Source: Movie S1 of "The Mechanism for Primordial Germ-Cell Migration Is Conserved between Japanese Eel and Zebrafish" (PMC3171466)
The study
The authors follow primordial germ cells (PGCs), the embryonic precursors of eggs and sperm, in embryos of the Japanese eel (Anguilla japonica), and also transplant single eel PGCs into zebrafish embryos to compare how PGCs migrate in the two species.

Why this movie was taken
It is part of the basic description of PGC behaviour in the eel's own embryo, without transplantation. Eggs at the 1-4 cell stage were injected with GFP-nos1 3'UTR mRNA. The message is degraded in somatic cells and stabilised in PGCs, so bright green (GFP) cells are taken to be PGCs; not every PGC is necessarily labelled. The embryo was filmed during somitogenesis, in 3% methylcellulose in 50% sea water at room temperature, on an inverted fluorescence microscope. Single panel, GFP on a dark background; the rest of the embryo is not labelled. The printed clock (h:min:s) runs from 0 to 3 h 45 min over 76 frames, about 3 min apart (the methods state 2 min). The printed scale bar is 50 µm.

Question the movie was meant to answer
How do labelled PGCs behave over time in the eel embryo during their migration period?

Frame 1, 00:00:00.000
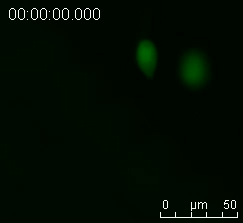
Primordial germ cells are set aside early and, in most fish studied, must crawl through somatic tissue to reach the site where the gonad will form. In zebrafish they do this individually: myosin contraction drives blebs at the front, the chemokine Cxcl12a, read by the receptor Cxcr4b, biases direction, and runs alternate with tumbling pauses. Whether eel PGCs share this machinery cannot be read from GFP alone. The label works because somatic cells clear mRNA carrying the nos1 3'UTR, in zebrafish largely through miR-430, whereas germ-plasm proteins such as Dnd protect it in PGCs. GFP fills the cytoplasm, so it reports cell shape and position. The surrounding tissue is unlabelled, but it leaves a very faint glow with a diffuse edge, probably out-of-focus embryo or yolk, and a faint streak beside one PGC. These are poor but useful references for telling crawling from carriage.

Two presumptive PGCs lie about 30 µm apart, centre to centre, and they are separate rather than clustered. One is roughly 13 by 25 µm and tapers to a point at one end, so it is already polarised; the point could be a leading protrusion or a trailing tail, and only movement will tell. Its neighbour looks rounder, but it is out of focus, probably at another depth, so small protrusions would be missed. The movie now asks whether these cells migrate, pause or change shape, and whether they do so independently.

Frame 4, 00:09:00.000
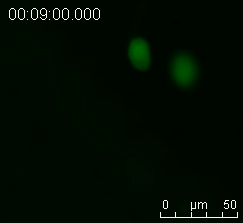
The better-focused PGC has pulled in its pointed end, a change of shape driven by the cell itself, but neither PGC has clearly migrated yet. Within the first 3 min the point withdraws by about 4 µm while the opposite, rounded end barely advances, and the cell then stays blunter, about 22 µm long and slightly wider. Actomyosin contraction probably draws the cytoplasm back into the body. That fits a retracting tail or an abandoned protrusion, so the cell's front is still undecided. Zebrafish PGC blebs grow and retract within a minute or so, so frames 3 min apart would miss such cycles.

Both PGCs also move about 5–6 µm in nearly the same direction, keeping roughly 30 µm between them. The faint streak beside the sharper cell shifts about 4–5 µm the same way, so passive carriage by moving tissue or drift of the whole embryo accounts for most of this shared displacement. Movement of one cell relative to the other is therefore the safer test of active migration.

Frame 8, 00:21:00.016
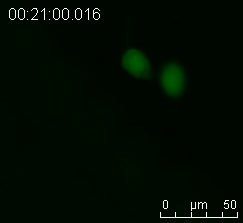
The PGCs now move relative to one another, the first evidence that at least one changes position beyond their shared displacement. Their spacing holds near 30 µm until about 15 min, then falls to about 26 µm by 21 min. From 9 to 21 min both cells turn to a new common heading, each shifting about 6 µm along it, but the neighbour also moves about 7 µm sideways toward the sharper PGC, which yields only about 2 µm. The faint tissue marks shift sideways by an intermediate 3–4 µm, so the neighbour runs ahead of the tissue while the sharper cell lags slightly, and both may contribute to the closing. The neighbour also comes into better focus, so one or both may be changing depth, or local tissue may be deforming between them.

The sharper PGC is also repolarising. A tiny side protrusion at 12 min is gone by 15 min; the cell then bulges at a new corner, which by 21 min has drawn out into a dimmer, thinner taper facing its neighbour. Local cortical weakening or contraction probably redirects cytoplasm this way. Such probing is typical of zebrafish PGCs choosing a front, but this taper could still prove a tail, and its direction alone does not show attraction or contact.

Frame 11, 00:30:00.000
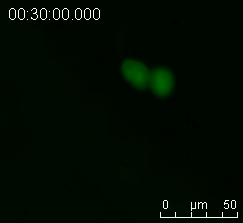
The two PGCs converge until their outlines touch. Their centres close from about 26 to 17 µm, a relative speed near 1 µm/min. They now travel in different directions: the neighbour shifts about 7–8 µm toward the sharper cell, which moves a similar distance at nearly a right angle. Uniform drift cannot explain that, so active crawling by at least one cell is likely, though local tissue deformation remains possible. The faint tissue streak moves about 6 µm in the neighbour's direction, so the neighbour may be partly carried and the sharper PGC may be the one moving more against its surroundings.

The sharper PGC's taper now behaves like a front rather than a tail. It is still thin and dim at 24 min; by 27 min it has filled into a blunt end, and by 30 min the brightest, probably thickest, part of the cell has shifted forward behind a slight waist. Cytoplasm probably flowed into the protrusion, as after blebbing, but no separate bleb is resolved.

The neighbour remains blurred, so the cells may be overlapping at different depths. True contact, adhesion or mutual attraction is unproven.

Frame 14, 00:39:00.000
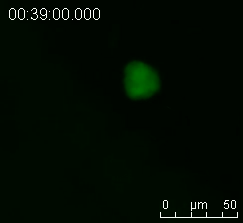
The two PGCs keep closing until they form one compact group, so their meeting was not a brief touch. The neighbour's far edge shifts about 8–9 µm in 9 min, roughly 1 µm/min, while the outer end of the originally sharper PGC moves only about 1–2 µm the other way. This does not show that the neighbour does most of the work: the faint tissue marks shift roughly 4–7 µm in the neighbour's direction over the same time, so the sharper cell, almost still in the field, is probably holding its place or crawling against moving tissue. Changes of shape could account for part of the edge movement.

A dim seam still separates the PGCs at 33 min, and by 36 min two bright regions lie inside a shared outline. By 39 min the pair has shortened from about 35 to 25 µm and individual borders can no longer be traced. The combined area shrinks only slightly, which fits cells packing together with partial overlap in depth, and gives no reason to infer fusion. E-cadherin mediates PGC contacts with surrounding cells in zebrafish, but adhesion here is a guess: both cells could simply be squeezed into the same tissue space. Whether they separate again will test it.

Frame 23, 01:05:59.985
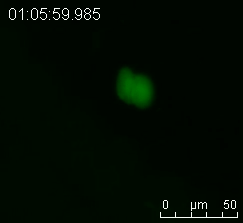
The two PGCs stay together for 27 min, constantly changing shape and rearranging within the pair, while the pair shifts only about 6 µm. The faint tissue marks keep moving meanwhile, by roughly 6–11 µm and not in quite the same direction, so slow carriage could explain the pair's net shift. The near-stillness in the field need not mean the cells have stopped crawling, and may include some movement against the tissue.

The boundary between the cells returns quickly: at 45 min a seam and notches divide two bodies lying nearly end-to-end. The outline packs down again by 48 min, opens once more at 54–57 min with the notch deepening, and by 66 min a dim seam separates two elongated bodies lying side by side. Cortical contractility probably continues through these cycles. The change from nearly end-to-end to side by side suggests the cells slide or rotate against each other, though changing overlap in depth could contribute.

The returning boundary argues against fusion. Prolonged contact makes mutual adhesion more plausible, but confinement in one tissue space still fits. Which cell is the original sharper one can no longer be told.

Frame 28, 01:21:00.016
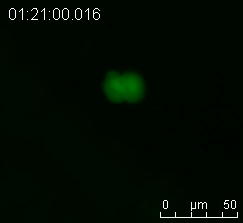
The two PGCs remain together while shifting about 7 µm in 15 min. Most of this comes in the first 9 min, at roughly 0.7 µm/min, before the pair slows. Both cells move with the left-hand PGC ahead and with no gap opening. The faint streak and the edge of the tissue glow move a similar distance in nearly the same direction, so most of this shared shift is probably carriage by the embryo or its tissue rather than crawling.

The movement within the pair is clearer. By 72 min the cells have slid along their shared boundary, so the leading PGC now extends past its neighbour at both ends. It then shortens from about 25 to 21 µm as the pair widens, leaving a small, dimmer knob at one end. Cortical contraction probably draws cytoplasm back into the body; the knob could be a retracting end or a weak protrusion.

The seam is sharp at 72 min and blurred by 81 min, but notches persist on both sides, so overlap in depth is likelier than fusion.

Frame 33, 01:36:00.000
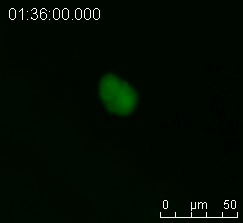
The two PGCs stay paired but begin to turn around each other. For the first 9 min both shift about 4–5 µm in the same direction with the left-hand PGC still ahead, and the faint tissue streak moves about as far, so this is probably carriage. From 90 to 96 min the leader moves only 1–2 µm, while its neighbour shifts about 7 µm, and the line joining them swings by about 40°. Uniform drift cannot produce this turn. It does not follow that the neighbour does all the work: the streak shifts about 4–6 µm over those minutes, so the leader, nearly still in the field, is also moving against the tissue. Crawling around each other is the likely cause, though local tissue rotation could contribute.

The neighbour also lengthens slightly and gains a dimmer, thinner lobe reaching beneath the leader's lower end. This may be a new front, or a flattened part of the cell.

The small knob on the leader broadens into the cell body by 84 min, so it was probably a weak protrusion that filled. The seam sharpens by 90 min and then tilts with the pair, further evidence that the cells are separate. Persistent contact during turning favours adhesion, but confinement remains possible.

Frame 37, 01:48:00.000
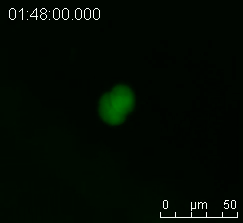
The two PGCs keep turning around each other without separating. If the upper cell is followed as the former leader, the line joining the cells swings a further 90° or so in 12 min, in the same sense as before, until they have passed from one diagonal to the other. Identity is least certain at 102 min, when the seam is faint.

The neighbour's lobe was probably a front: by 99 min it has broadened into a blunt end beneath the leader, as if cytoplasm flowed in and the body followed. The leader crosses to the opposite side. Crawling along each other could drive this, with contact limiting escape, although local tissue rotation could contribute. At 105 min a thin, very dim process projects a few micrometres from the far end of the lower cell, pointing away from its partner, and it has largely gone by 108 min. It is probably a short-lived exploratory protrusion, and shows that the lower cell still probes the tissue beyond the pair.

The pair's centre advances only about 6 µm net. It jumps about 5 µm between 102 and 105 min, but the tissue background lurches about 2 µm the same way, so part of that jump is movement of the embryo. A bright zone by the seam at 105–108 min probably marks overlap in depth, while the restored seam and deep notches show two distinct bodies.

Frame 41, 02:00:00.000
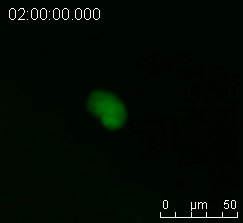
The two PGCs keep circling in the same sense while the pair moves on. Followed by their seam and notches, the line joining them swings roughly another 90° in 12 min, so they have turned more than half a revolution since about 90 min. That much turning is hard to explain by bending of the surrounding tissue and makes active crawling along each other more likely, although cell identity is uncertain when the seam fades. The pair's centre also advances about 7 µm, fastest between 111 and 117 min. The faint tissue streak moves the same distance in nearly the same direction, so the advance is probably carriage, whereas the turning belongs to the pair.

The pair tightens from about 28 to 25 µm by 114 min, with a bright zone of probable overlap. The cell on the advancing side then extends a dim, thin corner at 117 min that is a broad, rounded lobe by 120 min, as if cytoplasm had filled a new protrusion. The pair lengthens again to about 29 µm. A deep notch remains on one side, but the seam is now so oblique that the cells' borders are hard to assign.

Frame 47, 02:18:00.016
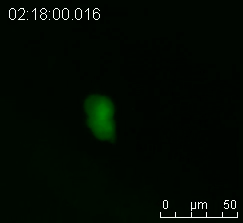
The two PGCs stop circling and settle nearly end-to-end, and one then begins a new outward protrusion. Their joint axis turns about 30–40°, mostly by 126 min, and then holds steady, so this relative movement has slowed sharply after roughly 90° in each of the two previous 12-min intervals. The seam that was hard to assign at 120 min is clear across the waist at 123 min, fades at 132 min while the pair keeps its length, and is again marked by notches by 138 min, which fits changing overlap rather than fusion.

The lower cell sends out a thin, dim process at 135 min. The rounded end had not withdrawn, so this is probably a new protrusion rather than a tail left behind. By 138 min its tip has barely moved, but the cell edge has advanced 2–3 µm and the process is a thicker wedge, as if cytoplasm is filling it. Its thinness looks unlike a round bleb, though 3-min sampling could miss one.

The pair shifts about 7 µm in 18 min. The faint tissue streak moves about 8 µm over the same time on a somewhat different heading, so most of the shift is probably carriage; relative to the streak the pair moves about 4 µm, roughly toward the end with the process, though such a small difference is uncertain.

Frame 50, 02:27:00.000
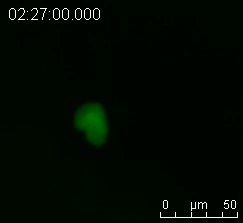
The lower PGC fills in its thin process but does not follow it, and the pair then begins to turn back the other way. By 141 min the cell edge beside the process has advanced about 2 µm while the tip barely moves, leaving a blunt corner; by 144 min that corner has rounded away. Cytoplasm probably filled the protrusion before cortical contraction reabsorbed it, so it looks like an exploratory protrusion that did not become a lasting front.

The pair's centre shifts about 2 µm up to 141 min, then about 5 µm sideways in the next 6 min. Faint tissue marks move about 5 µm sideways over the whole 9 min, so carriage probably explains much of this. From 141 to 147 min the upper cell's outer edge advances about 7 µm, while the lower cell's far end shifts about 4 µm the same way. That difference swings the line joining the cells by about 25°, opposite in sense to the earlier circling, and suggests that at least one cell is crawling or spreading.

The seam, level across the waist at 141 min, becomes oblique and faint as one notch deepens and the other smooths out. The cells are probably sliding and overlapping again, still without separating.

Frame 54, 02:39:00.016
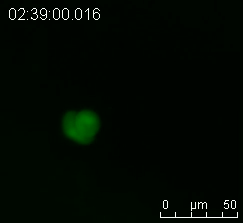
The two PGCs turn further, from a diagonal to a nearly side-by-side arrangement, and pack together, with one apparently rounding up as the other moulds around it. The upper cell becomes the left-hand one and the joint axis swings by roughly 55–60°, continuing in the sense opposite to the earlier circling. The direction of turning is therefore not a fixed property of the pair. A notch opens opposite the existing one by 150 min, and an oblique seam is clear by 153 min, again showing two bodies rather than fusion.

By 159 min the formerly lower cell appears as a disc about 16–17 µm across, while its partner curves along its side and probably beneath it. Cortical contraction could draw in the elongated cell, although an end-on view or overlap in depth could look similar. Such close fitting is compatible with adhesion, but also with squeezing into a shared space.

The pair's centre shifts about 7–8 µm at a fairly steady 0.6 µm/min, continuing sideways. The faint tissue marks move roughly 5–10 µm the same way, so this is probably carriage, but carriage does not by itself explain the cells' changing arrangement.

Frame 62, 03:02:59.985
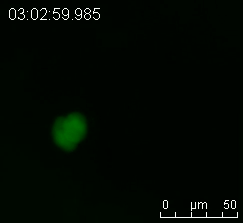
The two PGCs continue turning in the newer sense, slide apart along their contact, then reverse and pack together again without separating. Up to 171 min the rounder cell shifts toward the upper end while its partner draws in beneath it. With the preceding turn, the cells have exchanged ends: the one that lay below at 141 min now lies above, a rotation of roughly 150° opposite to the earlier circling. The pair lengthens from about 24 to 27 µm, with a notch on each side marking two bodies. By 174 min the partner's side has filled out along the rounder cell. By 183 min the pair is back to about 25 µm, and a cleft at the top restores much of the fitted arrangement of 159 min. Crawling along each other, with cortical contraction alternating with spreading, could drive this. The disc outline was already lost by 162 min, so the rounding up may have been brief or partly an effect of overlap.

The pair's centre moves only about 8 µm in 24 min, roughly 0.35 µm/min, slower than before and turning somewhat downward after 174 min. Faint tissue marks move about 10–12 µm in a similar direction, so carriage is enough to explain it. Contact that survives repeated sliding fits adhesion that can be remodelled, though confinement remains possible.

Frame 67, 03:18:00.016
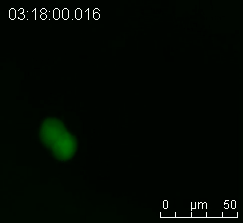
The two PGCs slide around each other without letting go, so the pair goes from tightly packed to nearly end-to-end. The right-hand cell starts slightly higher. By 189 min the two lie side by side with a clear seam and a notch at each end, and by 195 min the right-hand cell has moved past its partner's lower end. The line joining them swings by about 80–90°, in the sense of the original circling, before steadying after 195 min, so the pair has reversed its turning again.

In the field the right-hand cell travels roughly 14 µm in 15 min against about 5–6 µm for the other. Measured against a faint speck that moves with the field, however, the two cells move by similar amounts in opposite directions. The turn is therefore better read as mutual than as one cell crawling on a stationary partner. Uniform drift cannot produce it, though local tissue shear could contribute.

The pair lengthens from about 25 to 29 µm as overlap decreases, and a seam across the waist at 198 min again argues against fusion. Its centre moves about 9 µm, much as the speck does, which suggests carriage. Neither cell breaks away even with less overlap, which fits remodelled adhesion, but confinement remains possible.

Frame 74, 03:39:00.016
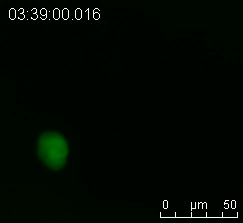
The two PGCs go from nearly end-to-end to tightly overlapping, and again neither leaves. They hold their length until 201 min, with a clear notch on each side. The upper cell then slides down beside its partner, moving about 8 µm by 210 min, while the lower cell shifts only about 3 µm. The line joining them tilts by about 20–25°, so the main change is shortening and overlap rather than turning. Uniform drift cannot explain the difference between the cells, so at least one crawls along the other. A faint speck beside the pair moves unevenly but in the upper cell's direction, so it is unclear which cell moves against the tissue.

From 213 min the pair packs into one outline as the seam fades and the centre brightens, which fits overlap in depth. The left cell's outer edge thins to a dim bulge at 216 min and is drawn in by 219 min, when a dimmer lobe with a notch beside it marks the lower end. This lobe could be a new protrusion or part of the overlapped cell. The pair advances about 8 µm overall, about as far as the speck, but only about 1 µm after 213 min, so the cells keep rearranging whether or not the pair is travelling.

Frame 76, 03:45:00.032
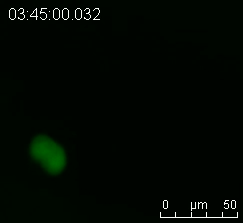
The two PGCs slide out of their tight overlap and end the movie as a diagonal, peanut-shaped pair, still in contact. The upper cell's outer edge moves about 5 µm in 6 min and the lower cell's about 3 µm, as the pair's centre shifts about 4 µm. The two ends move partly apart, so the cells reduce their overlap by crawling or spreading along each other, in addition to any carriage. The bright central zone fades into two brighter ends, and by 225 min shallow notches flank the waist, as expected if overlap in depth decreases. The dim lower lobe has become a full, rounded end by 222 min, so it was either a protrusion that filled or part of the overlapped cell being uncovered.

After about 195 min of apparent contact, neither PGC has left or fused with the other. These cells remain motile and repeatedly change shape, but much of that activity goes into rearranging around each other. Remodelled adhesion could hold them together, though confinement is not excluded. The faint tissue background has moved the same way as the pair through most of the movie, so its net travel is probably mostly carriage. With the body axis and gonad site unlabelled, directed migration toward the gonad cannot be judged.

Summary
The GFP-nos1 3'UTR reporter fills PGC cytoplasm and shows cell shape and position; the unlabelled tissue leaves only a faint glow with an edge, a streak and a speck. Two presumptive PGCs began separate, about 30 µm apart, with the better-focused one tapered. It withdrew that point and repolarised (0–21 min), while the pair converged at up to about 1 µm/min, touched by 30 min and packed together by 39 min. They then stayed together to 225 min, about 195 min of apparent contact. Seams and notches kept reappearing, from 45 min on, arguing against fusion. The cells turned around each other in one sense at about 90–126 min, back in the opposite sense at about 141–171 min, and forward again at about 183–195 min, alternating between overlapping and end-to-end arrangements. Short-lived thin, dim processes appeared at 105 and 135 min. Actomyosin contraction and cytoplasmic flow probably drove the shape changes.

Between 39 and 225 min the pair's centre moved nearly 80 µm, about 0.4 µm/min, along a fairly straight path. Most of this is probably carriage: from 39 to 159 min the faint streak moved about 54 µm and the pair about 49 µm in nearly the same direction, a difference of only about 16 µm in 2 h.

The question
The movie answers this partly. It clearly shows two labelled PGCs that remain motile, change shape, meet (21–39 min) and stay paired while rearranging. Active crawling is best supported by relative movement: the convergence, the turning at 90–126, 141–171 and 183–195 min, and the slide at 201–210 min. Which cell does the moving is uncertain, because a cell that looks still in the field may be moving against drifting tissue. Comparing 39, 108 and 159 min shows the pair and the tissue background moving together, so the net track is not evidence of migration. Whether a smaller directed movement toward the gonad is hidden within it cannot be judged without labelled somatic cells or the body axis. Blebs are unresolved at 3-min sampling, and two cells cannot represent the eel PGC population.

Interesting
The PGCs stay paired after meeting. This could mean mutual adhesion, perhaps through E-cadherin, or confinement in one tissue space. In zebrafish, longer PGC–PGC contact accompanies clustering at the gonad, yet cells can still move apart after touching [PMC4837475]. Persistence is well supported across 195 min here; the cause is uncertain. Labelled membranes and somatic tissue, E-cadherin disruption, and contact times from many encounters would test it.

The pair turns more than half a revolution in one sense (about 90–120 min), stops, then turns roughly 150° the other way (about 141–171 min) before reversing again. Each cell may use its neighbour as a substrate, with fronts that are repeatedly lost and remade. A fixed handedness or steady tissue rotation does not fit the reversals. I am fairly confident in the turning, less so in cell identity when the seam fades. Differently coloured PGCs, confocal stacks and an actin or myosin reporter, sampled every few seconds, would test it.

The pair's internal arrangement changes while the surrounding tissue carries it along. The tissue marks are faint and do not move identically, so a residual PGC movement of about 0.1–0.25 µm/min relative to them is possible but not secure. Tracking somatic nuclei alongside PGCs, then perturbing Cxcl12–Cxcr4 signalling, would separate carriage from guided crawling.

